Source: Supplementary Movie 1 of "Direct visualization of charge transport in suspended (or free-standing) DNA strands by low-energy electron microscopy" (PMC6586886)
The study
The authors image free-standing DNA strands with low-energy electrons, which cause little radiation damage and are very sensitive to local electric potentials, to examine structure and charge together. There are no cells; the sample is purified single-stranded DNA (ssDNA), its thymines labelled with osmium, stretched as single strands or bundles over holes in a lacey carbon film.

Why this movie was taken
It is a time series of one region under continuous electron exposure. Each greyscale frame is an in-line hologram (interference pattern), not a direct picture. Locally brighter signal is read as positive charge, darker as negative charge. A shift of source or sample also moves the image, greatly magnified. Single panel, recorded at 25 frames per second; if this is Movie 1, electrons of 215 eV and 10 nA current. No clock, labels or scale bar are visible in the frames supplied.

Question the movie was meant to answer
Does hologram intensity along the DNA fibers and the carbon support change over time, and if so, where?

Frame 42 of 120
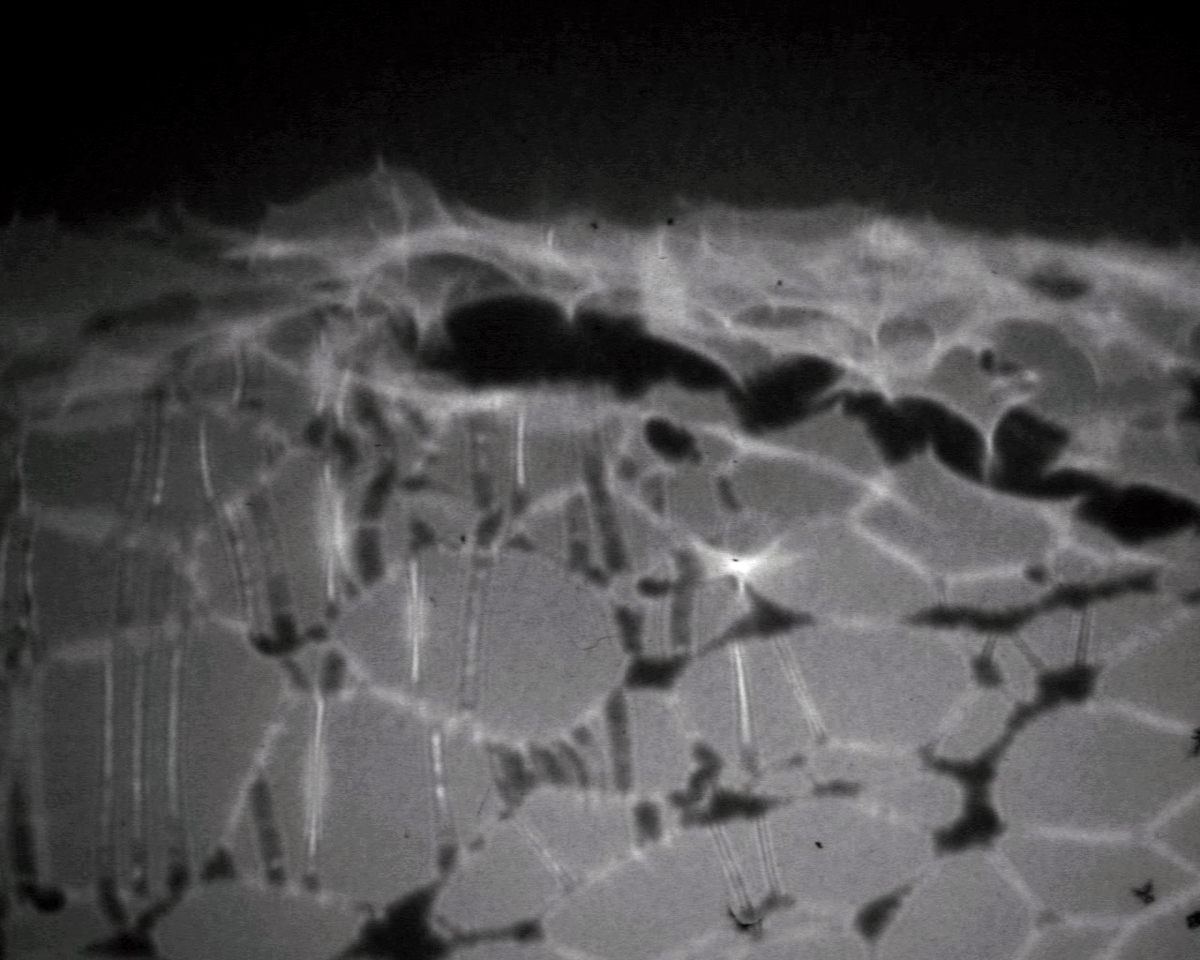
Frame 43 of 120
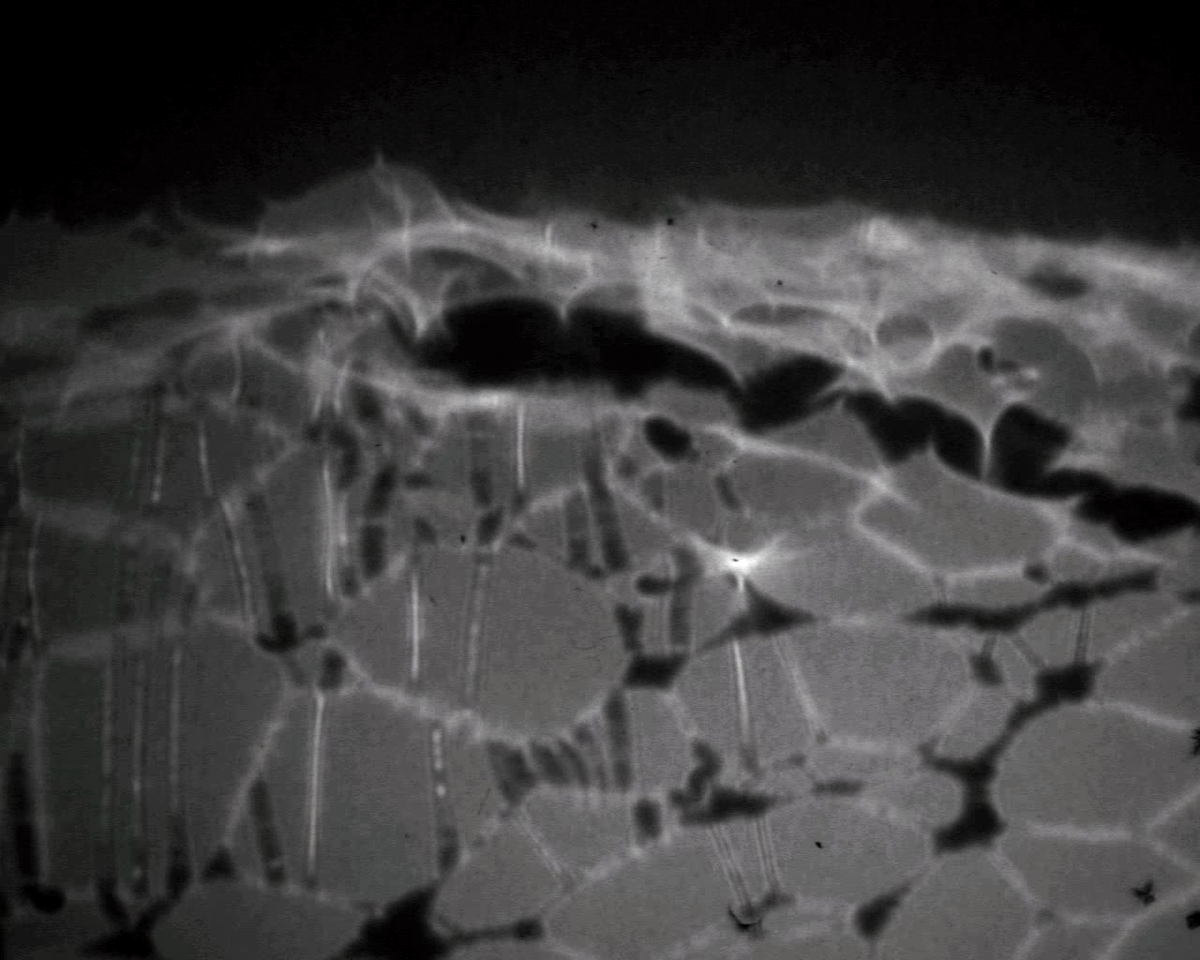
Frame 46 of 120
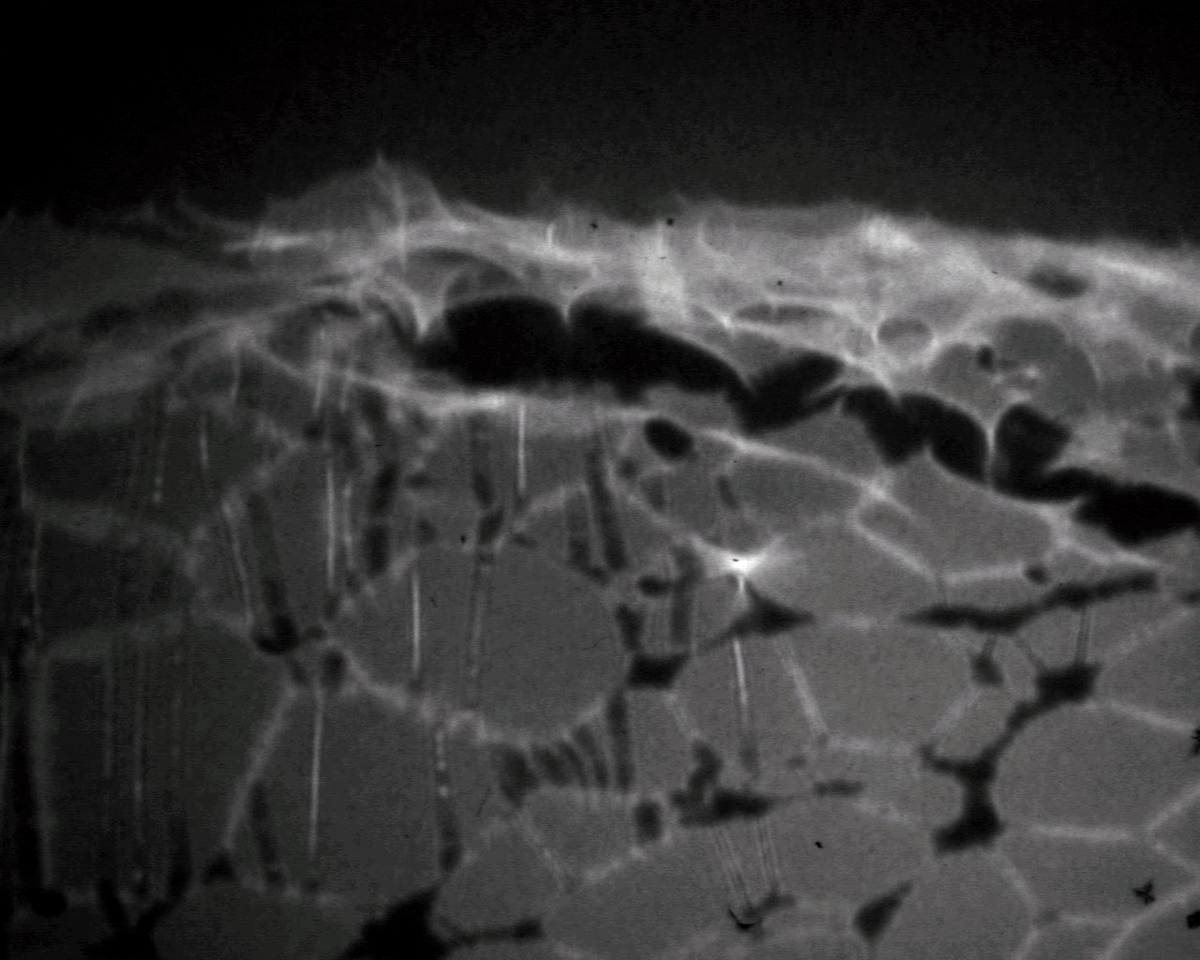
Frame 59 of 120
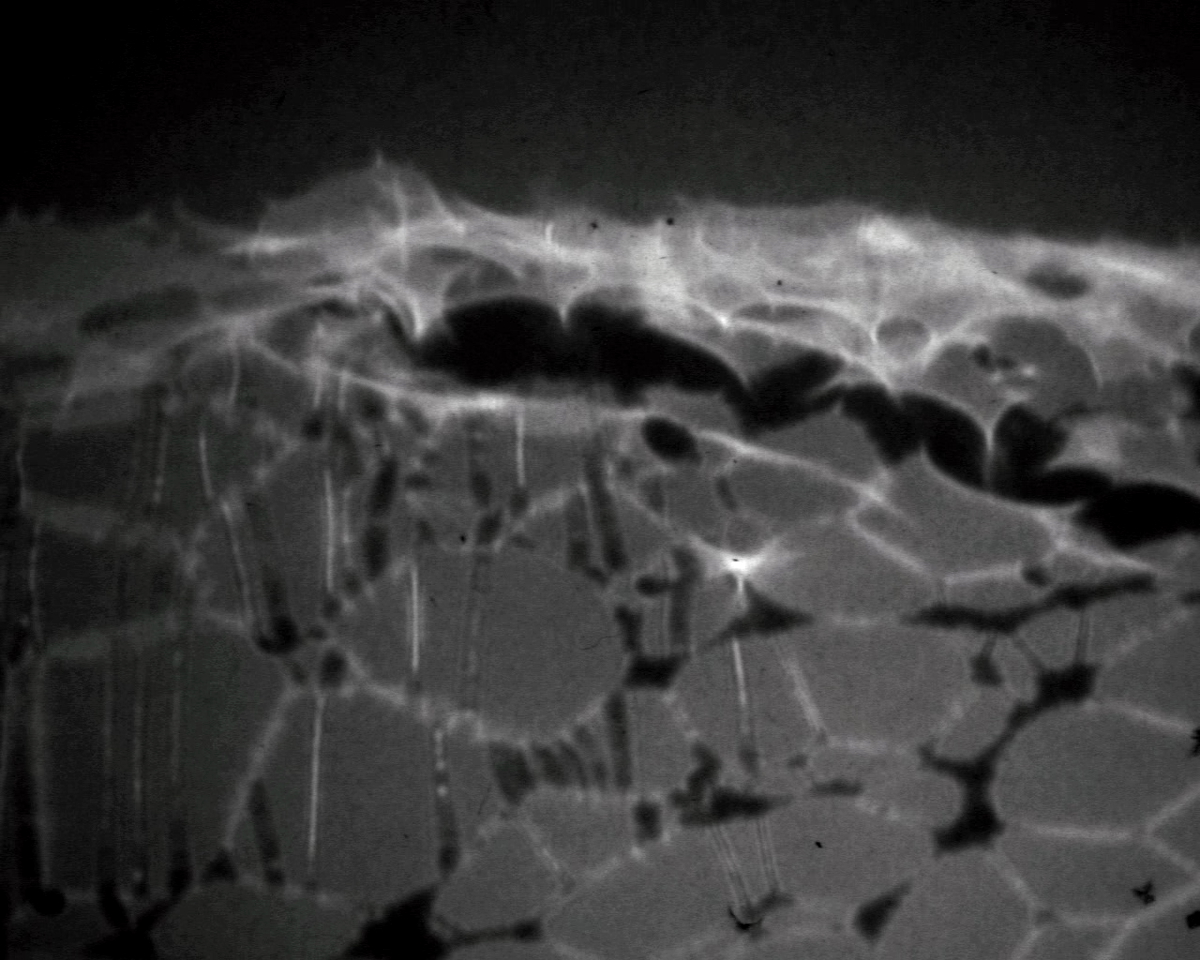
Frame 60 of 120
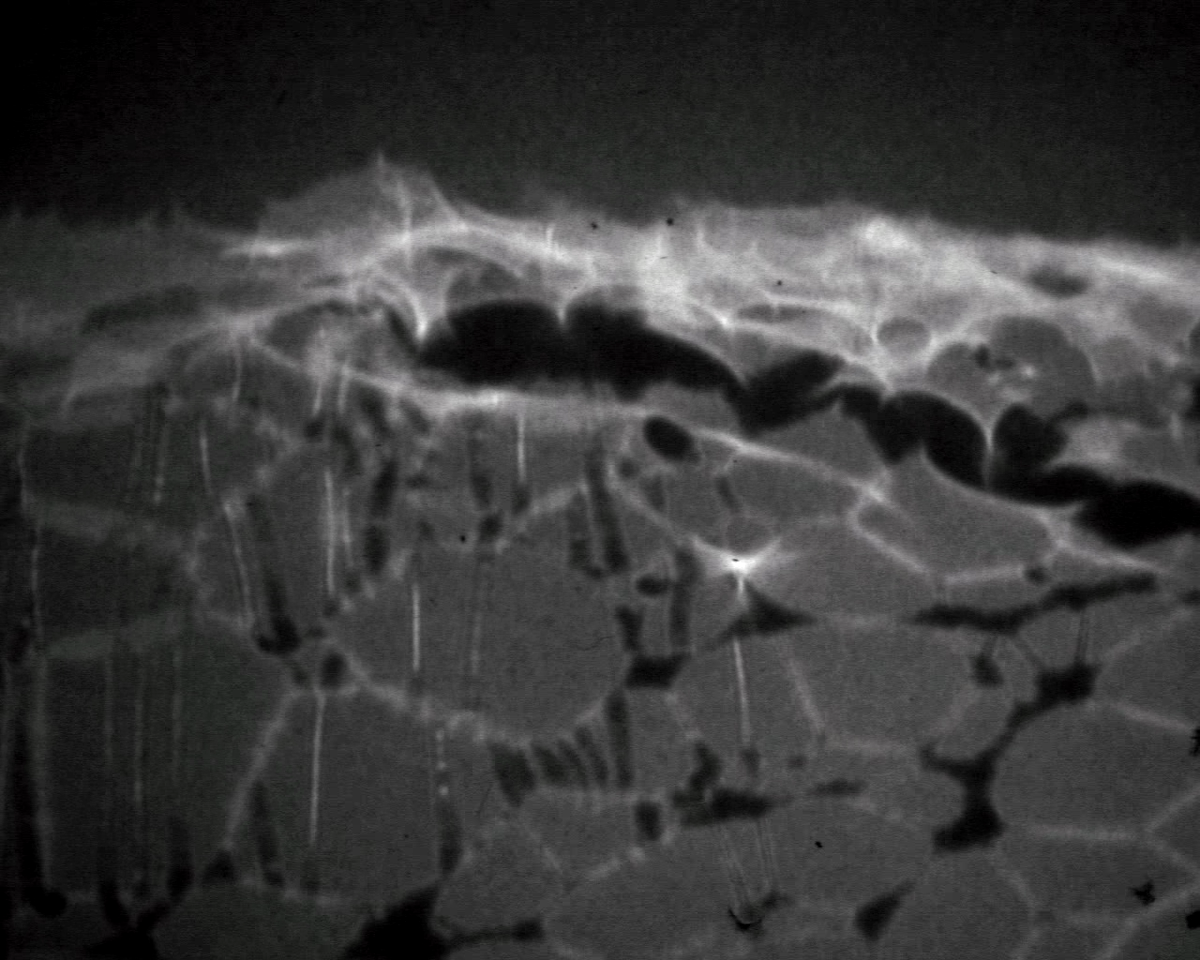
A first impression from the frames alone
Two wide mid-span glows collapse as the beam drops, and the narrow state persists. Frames: for the first ~1.7 s both strands carry a broad spindle of haze. The central strand sharpens at frame 43. The lower one sharpens, partly re-widens near 45, then stays thin from 46. Open holes dim at the same two steps. When the interior partly brightens at 115-120 the strands stay narrow, with at most faint flanking glow. Knowledge: a suspended insulating fiber can charge under electrons and can also vibrate. Inference: this may be a threshold response to beam current, with driven motion or beam-sustained positive charge falling below a critical dose. The image also jumped slightly at 43, and the later illumination never reached its starting level, so hysteresis is not shown.

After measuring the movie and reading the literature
Some DNA fibres stop blurring as illumination drops
In one dimming event, 3 of 13 suspended DNA fibres changed from wide spindles to thin lines within about four frames, which looks more like fibres ceasing to shake than like a change of charge alone, although the cause was not tested.

Untested first: beam current, vibration frequency and a current ramp were not recorded, so what drives the change cannot be settled here.

Single DNA strands or bundles hang across holes in a carbon net. Of 13 strands measured, 3 appear as wide spindles in frames 1-42, thin at the anchored ends and broad in the middle; the other ten do not swell strongly, and two of those could not be fitted well. In one event, frames 43-46, the two named strands become thin. Fitted blur falls from about 10 pixels to 2-8 at frames 43-45 and near zero from 46. Nearby holes dim in the same steps while the upper carbon brightens, so illumination was redistributed.

Charge or motion? The paper reads brightness as positive charge bending electrons inward. In a crude lens model charge alone fails; adding 10 pixels of blur repairs it. Blurring the thin profile by sideways motion explains 93-94% of the wide profile, and summed excess changes only 1.2-1.3-fold while width rises about fourfold. I favour motion as the main cause in the two named strands, at about 65%.

Several results speak against a purely mechanical story. Turning-point edges are missing and weak ridges remain in place. The third strand does not conserve its excess and seems drawn towards its neighbour late in the movie. Other strands shift or change contrast between the states. Electrostatic change therefore takes place too. Width does not follow brightness exactly at 43-45, and within plateaus the relation is weak. A beam threshold is only an inference.

'The narrow state persists' holds for the two named strands within the file, but says little: frames 115-120 regain only the brightness of frames 46-48. The third strand hazes again there, though its outer wing rises by only about 1.3 SD. Published Fig. 3c runs to 132 frames and shows brightness recovering after about 121, beyond this file. Fig. 2 shows the named strands thin, then wide 15 frames later, which occurs nowhere in the 120 frames. Probably the wide state returned; I matched this by eye only.

The paper shows thin and wide strands, the brightness steps and a general remark on moving fibres, without joining them. Beam-driven nanowire vibration is known, as are DNA resonators. What is left is a new case of a known kind and a caution for reading charge from such movies. The missing 12 frames or a current ramp would decide it.

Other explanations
1. Positive charge at mid-span (the authors' biprism reading) as main cause: about 20%. For: the points listed as 'against' above, and a thin state that fits a weak biprism (R2 0.97). Against: changing charge alone in a simplified 1D model gives R2 -0.68 and -0.48; a good fit needs blur raised from about 3 to 10 px. Charge and motion together are not excluded and may be likely for x=330.
2. Fluctuating charge on a still fibre: about 7%. For: keeps a central ridge. Against: R2 -0.5 to -1.8 in the same crude model.
3. Emission-tip or stage jitter: about 5%. For: 2 px shift; carbon edges sharpen in a crude gradient index, 0.38 to 0.60, which may be contrast. Against: 4 of 13 strands in the same frames stay within 1.5 px, and the widened strands have thin ends.
4. Display scaling or repeated frames: rejected; width is relative to the local hole and frame differences are never zero.
5. Permanent locking or hysteresis: about 10%. In 115-120 brightness was 63 and 45, the level of frames 46-48, so thin fibres are expected without memory; x=330 partly re-hazes; Fig. 2 suggests the named strands re-widen.

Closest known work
Nearest opened: PMC13726101 (passages): Bi2Te3 cantilevers in SEM, thermal blur at low beam, charging-driven oscillation at higher current, read from blur profiles. Same: beam-dependent vibration envelope. Differs: free-end inorganic wires and a scanned beam. It cites Vincent 2007 (self-sustained nanowire vibration under a constant electron beam) and Ayari 2007, titles seen only in its list.
PMC4595593 (opened, passages): free-electron backaction with an instability threshold in a nanowire; focused beam.
PMC6461617 (opened, passages): suspended DNA bundles as resonators measured by laser vibrometry; notes poor mechanical stability of a single suspended filament under electron-beam or laser examination; no beam-driven onset in the passages read.
PMC7412140 (opened, passages): biprism artefact and vibration limits in holography.
PMC6586886: source.
Left as new: a joint, fast narrowing of some suspended DNA fibres with falling illumination in low-energy holograms, as a caution for charge readings.

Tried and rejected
Charge-only and fluctuating-charge models. Amplitude modulated uniformly from zero: R2 0.84 and 0.88 with gain, below fixed amplitude. Resting-plus-moving mixture: rest weight 0.03-0.07, little gain. Dose curve within plateaus: r 0.66 and 0.24 (frames 1-42), -0.09 and 0.33 (46-113), so no clean relation. One-sided wing measure: works on central and lower, gives only about 1.3 SD for the x=330 return, and fails to show narrowing at x=520 (2.4 in 1-42, 2.9-3.8 later), although wing fraction fell there (0.43 to 0.22); the x=520 case is therefore not counted. Wing fraction at x=735/740 is unreliable near zero excess. Fig. 2 could be matched by eye only.

